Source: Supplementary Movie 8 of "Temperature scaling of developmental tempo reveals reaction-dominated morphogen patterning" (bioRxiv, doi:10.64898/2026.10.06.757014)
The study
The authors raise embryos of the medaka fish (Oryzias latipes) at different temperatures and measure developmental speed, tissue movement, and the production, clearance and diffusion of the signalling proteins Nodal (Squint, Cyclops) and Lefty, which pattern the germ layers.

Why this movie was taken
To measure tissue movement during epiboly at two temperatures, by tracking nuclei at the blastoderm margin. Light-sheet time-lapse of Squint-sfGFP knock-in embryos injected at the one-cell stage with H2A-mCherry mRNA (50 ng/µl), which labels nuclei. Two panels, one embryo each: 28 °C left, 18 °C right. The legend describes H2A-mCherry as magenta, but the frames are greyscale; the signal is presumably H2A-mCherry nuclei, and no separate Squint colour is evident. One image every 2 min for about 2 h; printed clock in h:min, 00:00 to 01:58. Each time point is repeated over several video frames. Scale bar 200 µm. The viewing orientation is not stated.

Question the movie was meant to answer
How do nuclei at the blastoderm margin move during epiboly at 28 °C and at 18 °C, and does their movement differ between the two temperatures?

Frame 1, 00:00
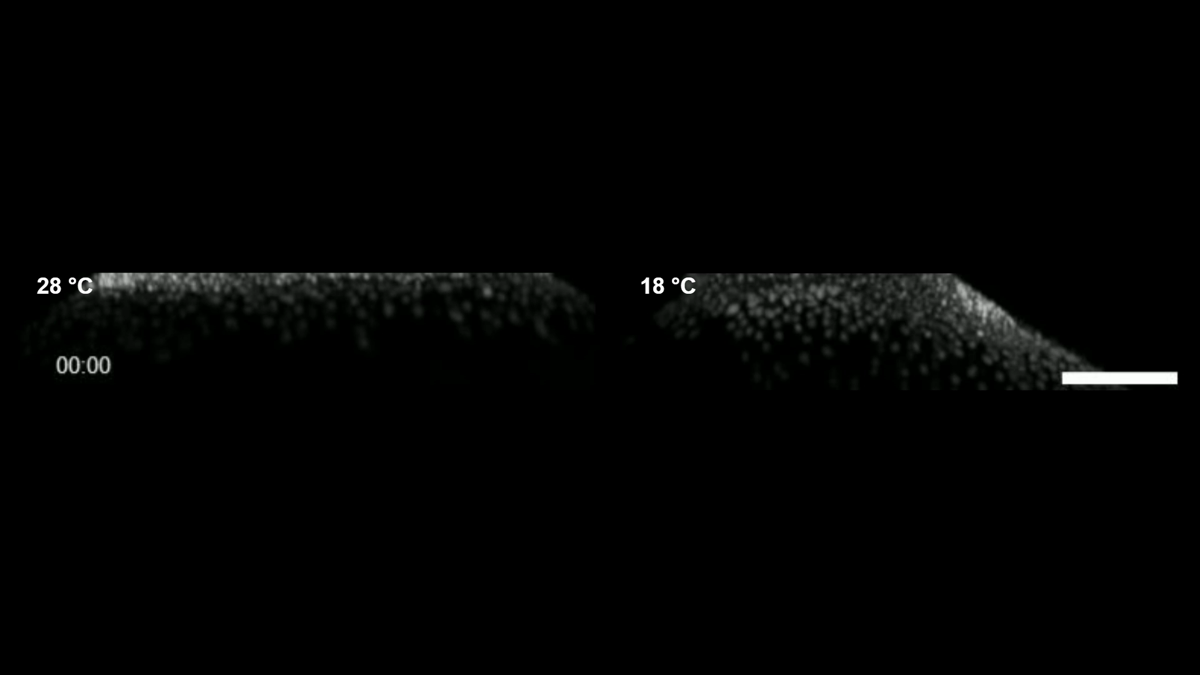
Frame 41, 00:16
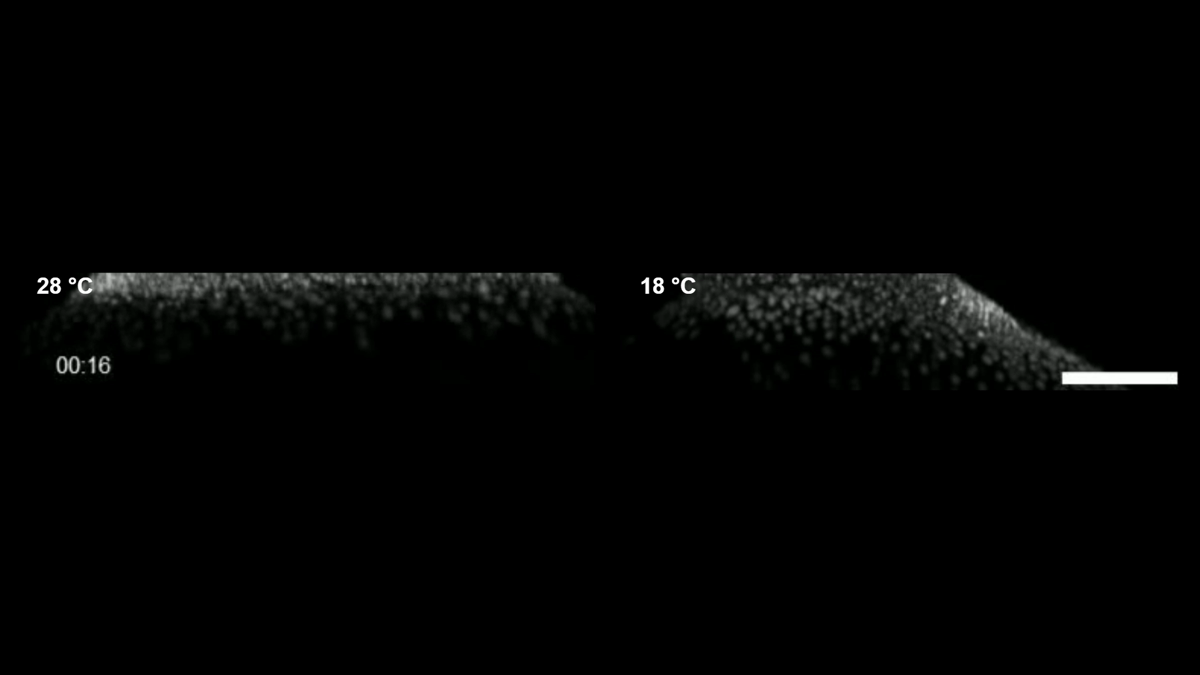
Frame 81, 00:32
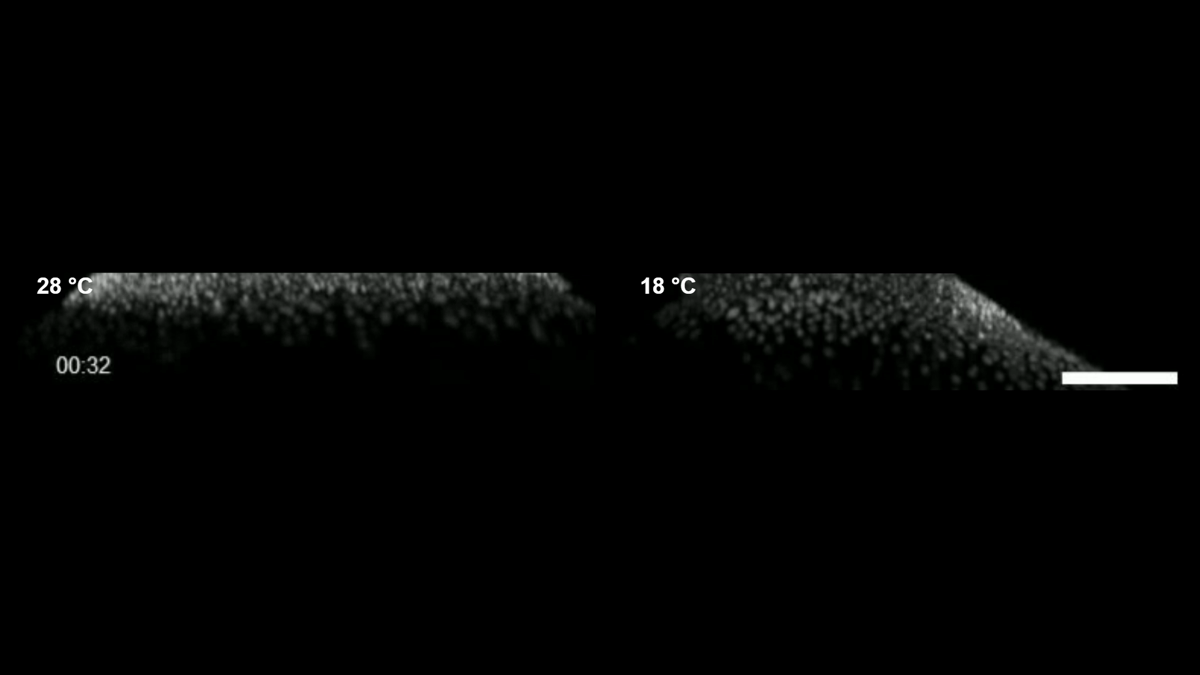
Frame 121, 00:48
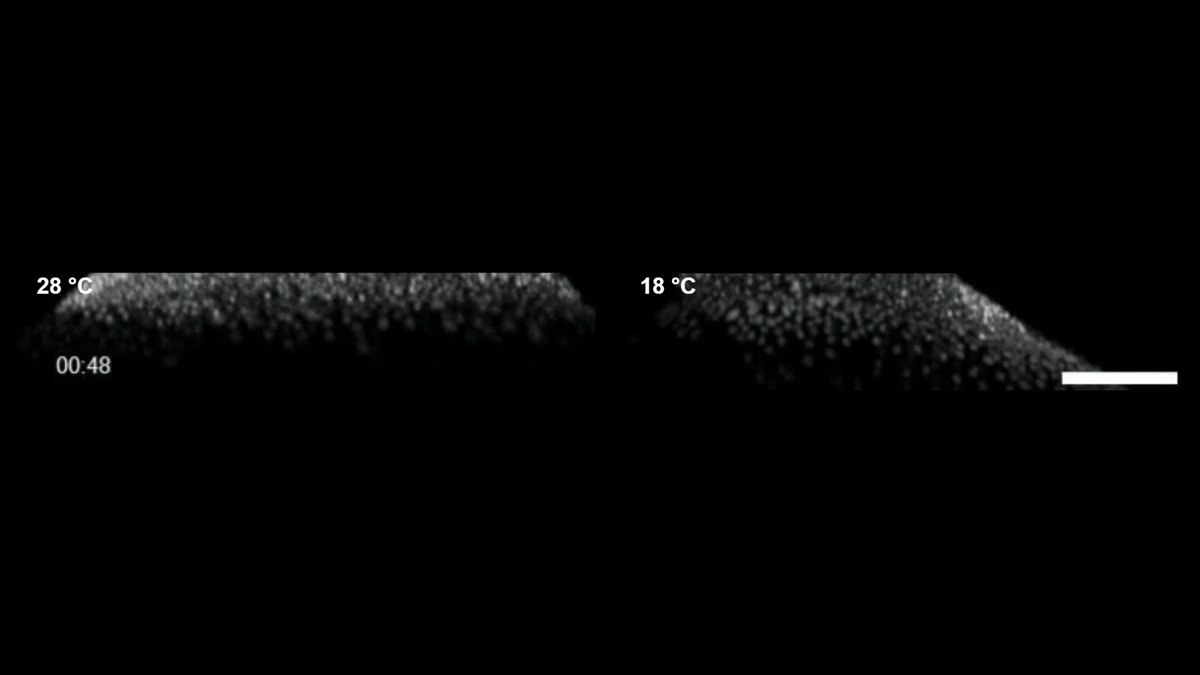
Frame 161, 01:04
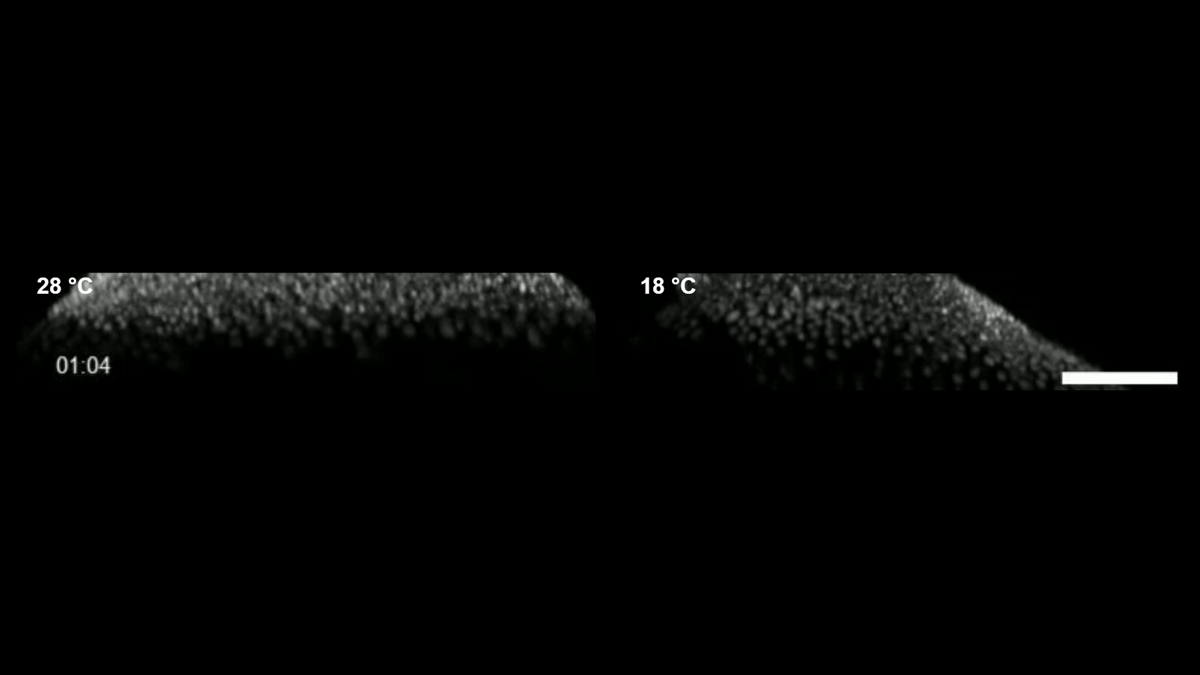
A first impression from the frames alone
Sparse leading nuclei start nearly still and are recruited late and in a graded way, so their belt narrows before it moves with the crowded cells. Seen: the sparse nuclei move at about 0.1 µm/min at first, then 0.3, 0.5, 0.6, 0.8 and about 1 µm/min. At 00:32 those nearest the crowded cells already creep while the farthest are almost motionless. The ragged fringe becomes a short, even fringe by 01:36. Established: in zebrafish, yolk syncytial nuclei also migrate toward the vegetal pole during epiboly. Inference: yolkward movement spreads from the crowded edge into a resting, probably yolk syncytial, layer. This would fit deep cells or enveloping layer pulling on that layer through attachments more than a yolk-cell motor that moves its nuclei first. The alternative is an independently timed start of yolk cytoskeletal traction. Slow rolling of the embryo alone does not easily explain neighbouring nuclei moving at different speeds, although curvature contributes.

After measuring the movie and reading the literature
Outermost yolk nuclei join medaka epiboly last
In one medaka embryo whose cell sheet is spreading over the yolk, the scattered nuclei lying ahead of the sheet, probably in the yolk's own surface layer, stay nearly still at first and then mostly start in order of distance, nearest first, so their belt narrows before and while it moves with the sheet.

What could not be tested comes first. There are no 3D data for correction on a sphere, no yolk-nucleus label, and no second 28 °C embryo with resolved tracks. The full sequence is seen in one embryo, in projection.

As a fish embryo begins epiboly, its cell sheet spreads over a yolk cell that has its own nuclei near the surface. In the 28 °C panel a belt of large, faint, scattered nuclei lies ahead of the crowded sheet. The first reader said they start nearly still and are recruited in order of distance, so the belt narrows before it moves.

The graded, late start holds. In pairs of sparse nuclei lying in the same column, the outer one started later in 63 of 73, earlier in 7; with a stricter edge threshold, in 71 of 76. Among 110 tracks, median onset rose from 13 min near the sheet to 68 min for the six farthest. Of 17 nuclei more than 60 µm ahead, all began below 0.2 µm/min and 13 exceeded 0.5 by 80-96 min. A fixed projection map combined with a shared time course does not absorb this in the first hour. Static lettering gave 0.03 µm/min.

Three measurements narrow the claim. Pair spacing shrank from 29 to 23 to 17 µm, so the belt narrows before and also during its movement. The crowded edge itself accelerates from 0.43 to 1.3 µm/min. In the Movie 7 view the outer nuclei never fully catch up (rho -0.58 at the end).

Movie 7 shows the sparse nuclei beyond the Squint-positive margin, supporting yolk syncytial identity, but it appears to be the same embryo. At 18 °C there is grading without late recruitment within 2 h. In Movie 9 the gap first widens, then closes. That is no clear independent repeat in two movies.

The interpretation is partly supported. Movement spreads outward from the margin; that the sheet pulls a passive yolk layer is untested. A yolk layer shortening beside the margin gives the same order, and zebrafish work reports local narrowing, membrane removal ahead of the margin and static distal membrane (PMC8585776). I put that at about 65%. Nuclei did not start at one fixed distance, so transmission through the cortex or a timed component remains open.

The preprint gives one epiboly speed per temperature. Its Fig. 1c shows the scattered halo in fixed embryos, without motion. What is left as new is single-nucleus onset timing in medaka, of modest interest.

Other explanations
1. Sheet drags or pushes a passive yolk layer (first reader's preference). For: margin-first order. Against: a yolk layer contracting at its margin side gives the same order, so these kinematics cannot separate the two; contraction of the yolk layer is the established zebrafish motor. About 15%.
2. Independently timed yolk traction. For: the edge accelerates too; nuclei do not start at a fixed distance from the edge (about 18 µm for near ones, 42-55 µm for far ones), so contact alone does not set timing; 7 of 73 outer partners start earlier. Against: a single simultaneous switch does not fit onsets of 13 to 68 min. About 12%; a mixture with the main explanation is possible.
3. Projection or rolling. For: single tilted view, no spherical correction. Against: a fixed position map times a shared time course leaves start-distance residuals; the Movie 7 view shows the same order. A changing roll is not excluded by the map test. About 6% as sole cause, but it distorts magnitudes.
4. Tracking or brightness artefact. Against: continuous single-nucleus kymograph lines, static control 0.03 µm/min. About 2%.

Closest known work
PMC8585776 (opened), zebrafish rab5ab: same - E-YSL narrows progressively, membrane removed just ahead of the margin, distal bleached membrane static until reached; differs - membrane and actomyosin, zebrafish. Left as new: onset times of individual nuclei, in medaka, in one embryo. It cites Hernandez-Vega 2017 for localised contraction; not found by search, not read.
PMC12912265 (opened), zebrafish camsap2a: same - E-YSL as motor pulling the attached sheet; differs - no nuclear onset times in the passages read.
PMC12132318 (opened): no match for the terms.
Betchaku and Trinkaus 1978 and Trinkaus 1984, Fundulus: narrowing of a wide external yolk layer before it advances, from memory; seen only as citations, so a lead, not a test.
No medaka nuclear-tracking paper was found.

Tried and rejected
Fixed foreshortening map with a shared time course: rejected as sole cause. Recruitment at one constant distance: rejected, distance at onset rises with initial distance. Simultaneous onset: rejected. Strict 'narrow first, then move': rejected, spacing keeps shrinking to the end. Movie 7 as independent replicate: rejected, apparently the same embryo. Movie 9 width series: threshold based, first widens, not used as a repeat. Automatic crowd-edge line in Movie 7: unreliable late, so binned by start position instead.

